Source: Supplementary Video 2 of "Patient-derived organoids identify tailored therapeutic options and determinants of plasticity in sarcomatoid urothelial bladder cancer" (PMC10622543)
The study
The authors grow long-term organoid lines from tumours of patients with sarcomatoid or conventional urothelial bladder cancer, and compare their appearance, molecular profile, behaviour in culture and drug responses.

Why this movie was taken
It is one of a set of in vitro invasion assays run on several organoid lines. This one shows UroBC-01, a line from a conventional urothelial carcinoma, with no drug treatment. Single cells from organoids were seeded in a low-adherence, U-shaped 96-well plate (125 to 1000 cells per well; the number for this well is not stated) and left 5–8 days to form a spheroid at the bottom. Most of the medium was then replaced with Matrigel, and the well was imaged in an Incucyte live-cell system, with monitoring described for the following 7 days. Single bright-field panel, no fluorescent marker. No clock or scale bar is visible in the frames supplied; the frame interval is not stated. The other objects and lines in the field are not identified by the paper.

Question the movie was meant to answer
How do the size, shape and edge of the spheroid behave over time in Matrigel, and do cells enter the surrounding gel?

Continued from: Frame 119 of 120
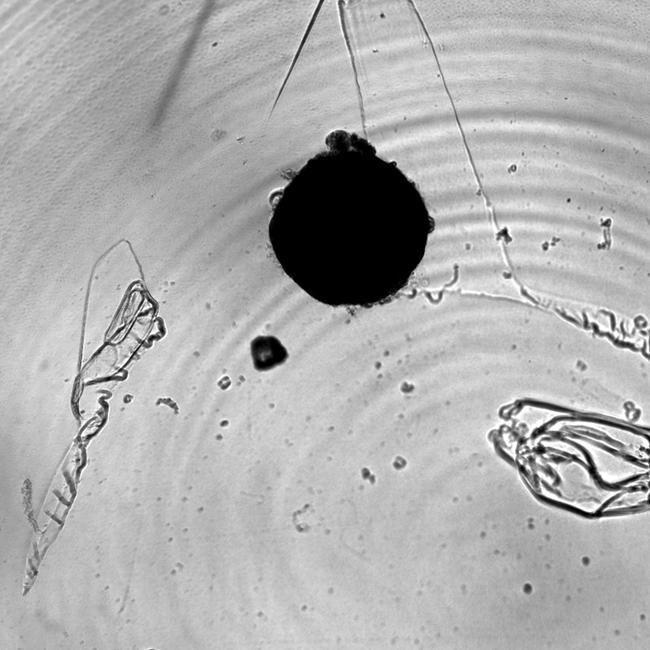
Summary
Without surface grip, the carcinoma cells hold together as a compact spheroid; in other epithelial lines this depends on E-cadherin and actin (PMC6361217). Matrigel then offers their rim an integrin substrate. They respond mainly by cohesive expansion. Between frames 1 and 119 the oval becomes nearly round and its silhouette grows about fivefold, about 2.3-fold in diameter. Equal growth in depth would mean roughly twelvefold volume, so proliferation is the likely driver, although flattening, loosening and an early focus shift may add to it.

No clock is shown; if the movie spans seven days, frame 46 is near day 2.6, 76 near day 4.4 and 88 near day 5.1. Three companion assay movies run for 85 to 139 frames, so that span is uncertain. Rim bumps come and go throughout, mostly overtaken by the margin. A translucent dome appears by frame 55, inflates into a clear blister in frames 76–87 and collapses at 88. A granular lobe, probably extruded cells, rises on the upper edge in frames 103–119. Nearby specks often move inward, suggesting matrix traction.

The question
The movie answers clearly for size and shape, and partly for invasion. The spheroid enlarges throughout and rounds up (frames 1, 46, 76, 88, 119), with somewhat slower widening after about frame 103. Its edge starts smooth, then becomes finely bumpy, with a transient blister (76–88) and a late lobe and frayed wisp (119). None of these becomes an elongating strand, and no cell clearly migrates into the gel, so this line behaves as cohesive and non-invasive here. The study's sarcomatoid line SarBC-01, in the same kind of assay, radiates branching strands and separate cells, so the assay can show invasion when it happens. One bright-field plane of an opaque body cannot exclude invasion above or below, or single cells resembling specks. One untreated well also cannot establish the line's general behaviour.

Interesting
The spheroid's diameter rises almost linearly, by about one percent of its starting value per frame, until it slows near the end. This means growth in proportion to surface area, the rule that best fitted spheroid data in one comparison of models (PMC3598098), and would be expected if division is confined to a rim. Confidence is high for the trend, low for the cause. EdU, pimonidazole and cleaved caspase-3 staining of sections would test it.

The blister widens over about ten frames to about a third of the spheroid's width and collapses in one step, which suggests a sealed cell layer that pumped fluid and then failed, meaning some cells keep epithelial polarity and tight junctions. Confidence is moderate for a fluid-filled blister, low for active transport; dying cells could also release fluid. Membrane dye, ZO-1 staining, a viability dye and ion-transport inhibitors would separate these.

Specks on several sides move inward while the margin advances, one pair by about three-quarters of the starting diameter, and faster once the margin is near; others beside them stay fixed, perhaps on the plastic. In collagen, growing spheroids likewise push the nearest matrix outward while pulling in matrix farther away (PMC4896628). Cells may pull on the gel without invading. Confidence is moderate, since gel relaxation could contribute. Embedded fluorescent beads, with blebbistatin or integrin β1 blockade and cell-free gel controls, would test it.

